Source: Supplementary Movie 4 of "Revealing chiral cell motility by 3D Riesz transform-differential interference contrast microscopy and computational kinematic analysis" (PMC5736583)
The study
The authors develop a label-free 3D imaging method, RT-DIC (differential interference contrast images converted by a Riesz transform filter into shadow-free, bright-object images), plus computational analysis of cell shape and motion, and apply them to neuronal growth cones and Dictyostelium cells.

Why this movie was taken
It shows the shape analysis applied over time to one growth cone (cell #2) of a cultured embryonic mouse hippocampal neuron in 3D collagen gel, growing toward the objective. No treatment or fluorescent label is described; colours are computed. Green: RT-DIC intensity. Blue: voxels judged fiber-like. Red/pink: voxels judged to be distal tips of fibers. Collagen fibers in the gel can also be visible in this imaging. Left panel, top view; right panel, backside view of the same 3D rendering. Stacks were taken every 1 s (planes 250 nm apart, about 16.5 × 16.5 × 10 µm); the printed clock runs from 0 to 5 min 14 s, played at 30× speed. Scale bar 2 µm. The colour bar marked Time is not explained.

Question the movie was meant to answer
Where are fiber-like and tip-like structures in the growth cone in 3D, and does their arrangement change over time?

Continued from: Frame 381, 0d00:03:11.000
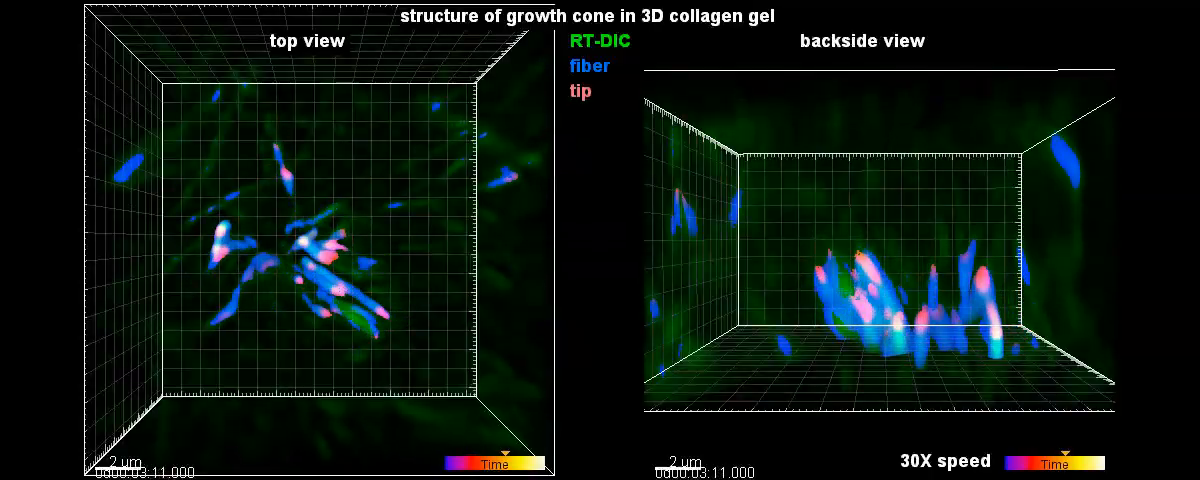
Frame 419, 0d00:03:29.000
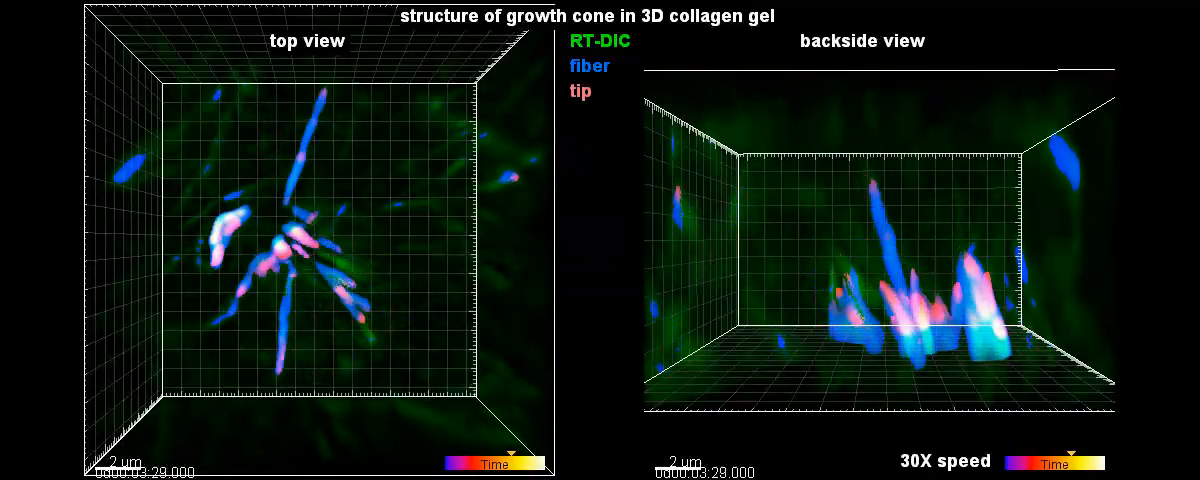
The growth cone swings a long filopodium from one side to the other. A thin, beaded strand leans to one side until 3:22. At 3:23 it is long and bent, and by 3:24 the process is straight and leans the other way from nearly the same base, so its shaft has shifted by roughly 3 µm in about a second. It then thickens and keeps its length until about 3:28. Tip assembly cannot explain that: growth-cone filopodia elsewhere extend at about 0.07 µm per second (PMC5626553). Probably one existing filopodium pivoted and became dense enough to be detected. Filopodia of other cells also sweep around their base, which is attributed to twisting of the actin core, but in collagen typically by only about 0.1° per second (PMC8960877). So fast a swing may instead be a bent shaft springing free, for instance from a collagen fiber.

From above, another process becomes detectable by 3:21 on the opposite side, then gains about 0.5 µm and a tip cap, a rate that actin-driven extension can explain. The recently risen column joins its neighbour as a broad, dense wedge from 3:14. Across the cone, closely packed fingers separate and shorten. The large collagen pieces stay put.

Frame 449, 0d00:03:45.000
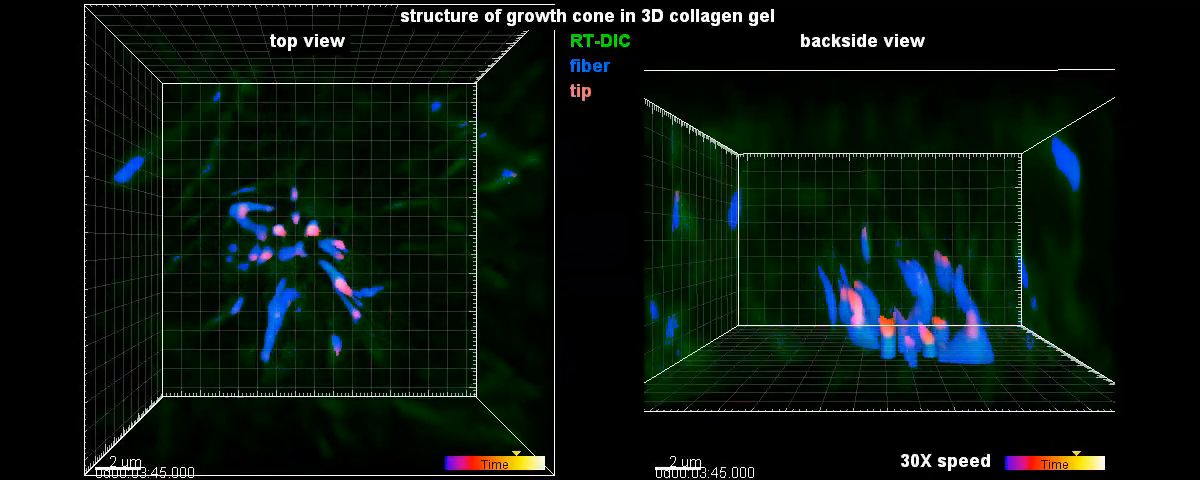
The growth cone pulls in its longest reach and breaks its thick bundles into separate fingers and short stubs. The tall spire sinks by about 3 µm between 3:29 and 3:33, passing through intermediate heights, while the upper process seen from above loses only about 1.5–2 µm by 3:35. That process then holds until 3:40 and is a chain of beads by 3:43, mostly gone by 3:45. Stepwise shortening suggests retraction, with retrograde flow exceeding tip assembly, but the final fragmentation may be thinning below detection.

The dense flank wedge broadens from above by 3:35, gaps open in it, and by 3:45 it is a hooked strand. From the side, separate fingers stand above a broad, low base, probably filopodia left as intervening material withdrew. The whole cone also becomes optically lighter: its summed RT-DIC signal falls by about 40% between 3:30 and 3:45, to its lowest of the movie so far, while the gel around it does not dim. So cytoplasm probably drained back toward the neurite, out of the imaged volume, or the protrusions thinned together.

The process opposite the retracting one thickens and swings slightly sideways, so the loss is not uniform. The large collagen pieces stay put.

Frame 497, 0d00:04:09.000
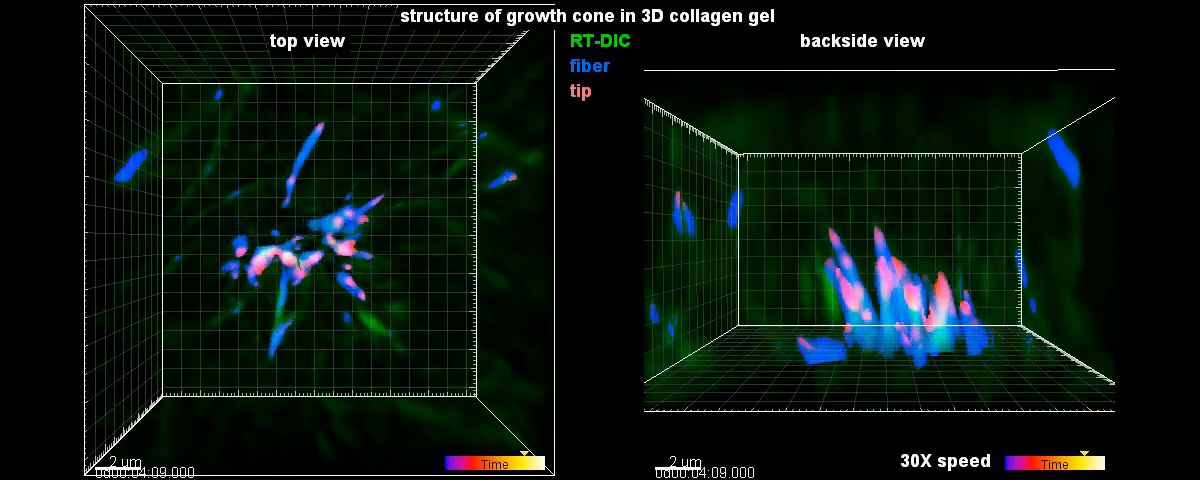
The growth cone rebuilds its protrusive front, raising two filopodia together over a more continuous base. In the side view, the central spire gains about 1–1.5 µm from 3:52 to 4:09, and its neighbour almost 1 µm from 3:56. Both keep tip caps. At just under 0.1 µm per second, actin assembly outpacing retrograde flow is a sufficient explanation.

From above, the long upper process returns as a beaded strand by 3:56, gaining over 2 µm of reach in about 4 s. That is probably too fast for growth alone, so its disappearance by 3:45 was probably partly lost detection. It then thickens and swings sideways by about 2 µm, suggesting a base that pivots or a shaft that bends.

The flank wedge breaks down to small fingers, while a low process emerges on the opposite flank by 4:05. Beside the outer spire, an RT-DIC patch persists in both views from 4:01, probably a veil or a thick process. The large collagen piece stays put.

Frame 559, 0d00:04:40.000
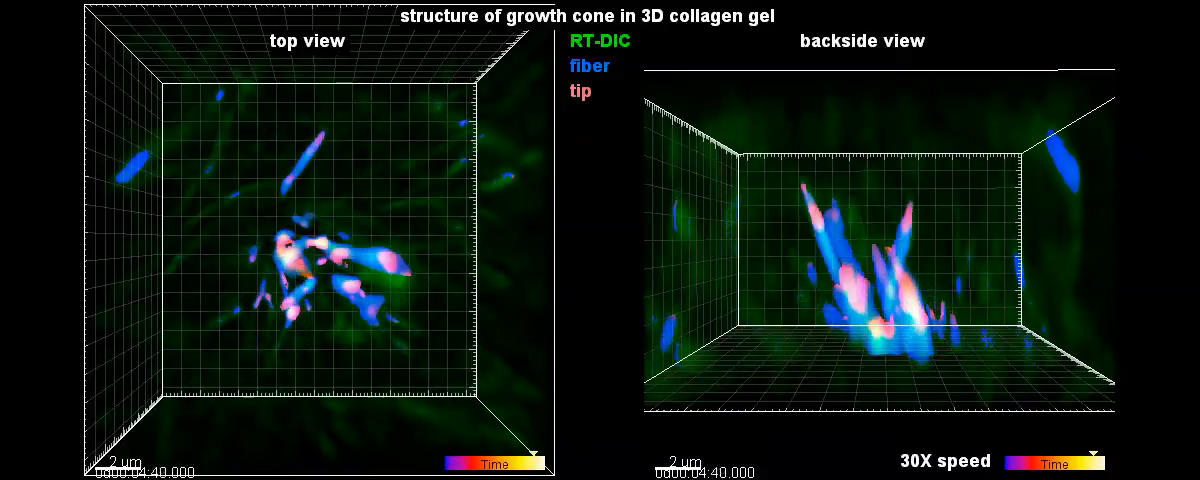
The growth cone runs another finger-to-sheet-to-finger cycle, ending with two long, diverging spires. Its earlier pair drops by about 1 µm by 4:14 and the fingers become a palisade of similar heights, packed tighter by 4:19. By 4:26 one flank is a broad blade 1.5–2 µm taller than that palisade, with a slender spire already standing at its inner edge. The blade breaks into faint patches over the next three seconds while the spire brightens and remains, so membrane or cytoplasm probably withdrew around a surviving bundle, although lost detection could exaggerate the speed.

The spire keeps its height to 4:36 and leans progressively outward. From about 4:36 a broad, faint fan of RT-DIC signal spreads over the blade's flank, best seen from above, too weak for fiber calls. By 4:39 a faint strand stands within it, and by 4:40 that strand is a dense, outward-leaning spire about 1 µm taller than its partner, matched from above by a thick arm. The arm thus probably condensed from a thin fan of membrane already in place rather than growing several micrometres by tip assembly.

The long upper process loses roughly 1 µm by 4:19 and then nearly holds, while the opposite one fragments and disappears. The large collagen piece stays put.

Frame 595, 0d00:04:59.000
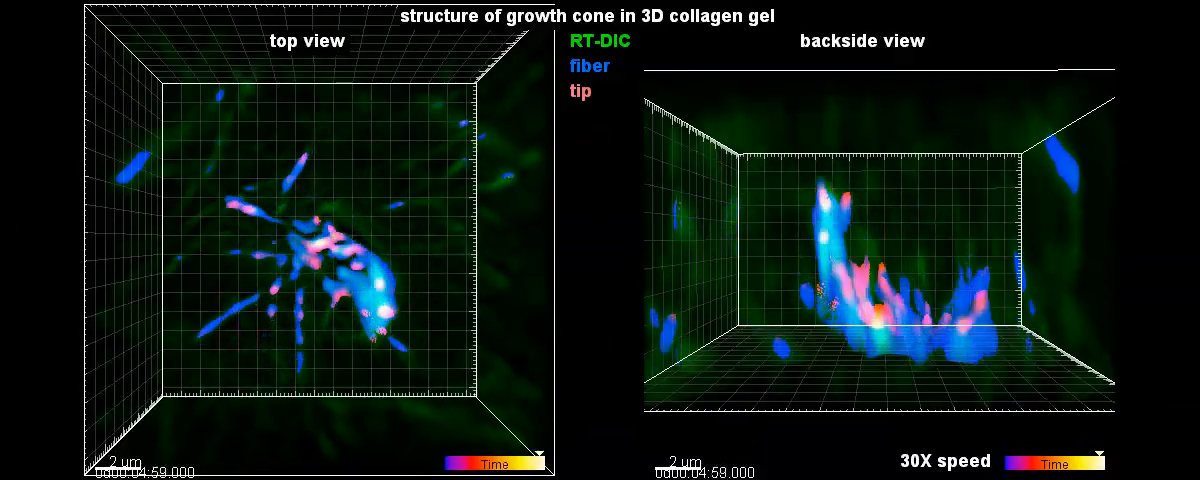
The growth cone polarises its protrusions, with one flank consolidating into a thick arm while the other sends out thin radial processes. The thinner of the two diverging spires keeps leaning outward until 4:41, then fades within about two seconds and is not rebuilt; a faint RT-DIC strand at a lower angle briefly marks it, so it tilted as it thinned. Its counterpart keeps most of its height, thickens and becomes more upright. From above, the matching arm sweeps into a curved lobe. Its outer edge fails the fiber test at 4:49 and again at 4:57, but that edge is the densest RT-DIC ridge of the arm, not a thin margin. Probably cytoplasm and actin bundles are gathering there.

On the opposite side, several slender processes fan out between 4:46 and 4:53, and some lengthen by 4:59. Filopodial growth is likely, but faint RT-DIC lines there beforehand show that some were already present below detection; retraction fibers are another possibility. A low rounded outline there breaks up by 4:56, and a broad, tip-bearing blade stands there by 4:59.

The long upper process loses about 1 µm around 4:46–4:49, and its near end disappears from the fiber calls. The large collagen piece stays put.

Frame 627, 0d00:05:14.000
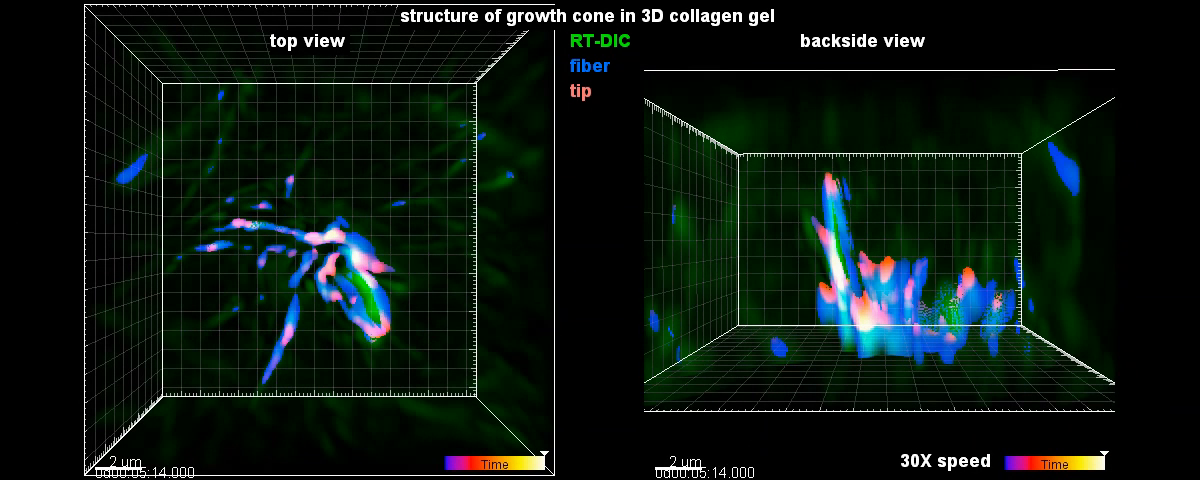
The growth cone ends the movie still rebuilding, with a tall, dense arm on one flank and thin protrusions on the other. The arm briefly broadens by 5:02, narrows to a slender tip-capped spire by 5:09 with little loss of height, then by 5:14 shows two fiber-like edges around a strip without fiber calls. From above, that strip coincides with the arm's brightest RT-DIC ridge, so it is a thick core that fails the fiber test rather than thin membrane between two bundles. The opposite blade likewise swells into a fiber-rimmed dome by 5:11, about as dense inside as at its rim, and has shrunk between separate fingers by 5:14.

A central finger appears about 2 µm taller by 5:09, where a narrow RT-DIC finger stood at 5:06, so it was there before its fiber call; it then sinks by about 1 µm. From above, two lower radial processes give way to one at an intermediate angle, through lateral bundling or loss of one while the other swung. An upper process becomes more continuous with the base.

Across five minutes, protrusions repeatedly turn over without steady advance of the tips, while the cone's optical mass ends about 2 µm nearer the arm's flank. The large collagen piece hardly moves: exploration without visible traction.

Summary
A growth cone probes its surroundings by pushing out actin-based protrusions while retrograde flow pulls them back. Neither process is labelled here, so these mechanisms are inferred. This cone starts as a crowded brush of tip-capped fingers and becomes fewer, splayed groups by 0:43. Between 1:00 and 1:41 a pair of fingers fuses into a thick blade that sharpens into a spire. By 2:21 a comb of fingers radiates from the cone, which then consolidates into longer arms by 2:52. At 3:23–3:24 a long filopodium swings from one side to the other. Long reaches are then largely lost by 3:45, when the cone's summed RT-DIC signal has fallen by about 40% in 15 s; it recovers to its starting level by the end. Two filopodia rise at just under 0.1 µm per second around 3:52–4:09. Another finger–sheet–finger cycle follows, and from 4:43 one flank builds a thick arm opposite thin radial processes. Most protrusions last seconds to tens of seconds, though one upper process persists for about a minute. The tips show no steady advance, but the cone's optical mass ends about 2 µm to one side of its start.

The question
The movie answers that the arrangement changes clearly, but answers where the structures lie only partly. Fiber-like structures radiate from a dense base, and tip calls cap many of their distal ends, as 0:43 and 2:21 show best. Tip calls also cover crowded central regions (0:00), so not every call is a distinct filopodial end. The layout differs strongly between 0:00, 2:21, 3:45 and 5:14. Some fiber calls outside the cone are probably collagen. Appearance and disappearance of calls cannot be equated with growth and retraction: thin strands persist in RT-DIC without fiber calls (0:48), and some of the densest parts of the cone fail the fiber test (1:04, 2:09, 2:36, 5:14). The gaps in the fiber calls are therefore not a map of thin membrane. No steady forward growth is established.

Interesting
1. Filopodia pivot as well as grow. One shifts by roughly 3 µm in about a second (3:23–3:24), and the process that reappears at the same site sweeps more slowly at 3:56–4:04. Sweeping lets one filopodium probe a wide cone of gel. Fairly confident that it moves, though a single bent stack cannot prove it is the same filopodium; the cause, actin twisting or elastic release from a collagen fiber, is unknown. Test with faster 3D imaging, labelled collagen and myosin V inhibition.

2. Sheets and fingers seem to interconvert (1:19–1:41, 4:26–4:40). The best case is the faint fan that condenses into a dense arm at 4:36–4:40. Moderately confident; many other apparent veils are thick processes. Test with membrane and actin labels, with Arp2/3 or formin inhibition.

3. Flanks behave differently, with one thickening while another thins (4:43–5:14), and the cone's mass moves toward the thick flank. This may reflect local signalling or competition for actin, and may precede turning. The asymmetry is fairly certain, its cause unknown. Test with Rac/Cdc42 sensors, microtubule imaging and longer tracking. Collagen on most sides creeps by a few tenths of a micrometre, broadly in one direction, which looks like drift rather than traction; embedded beads would test this.

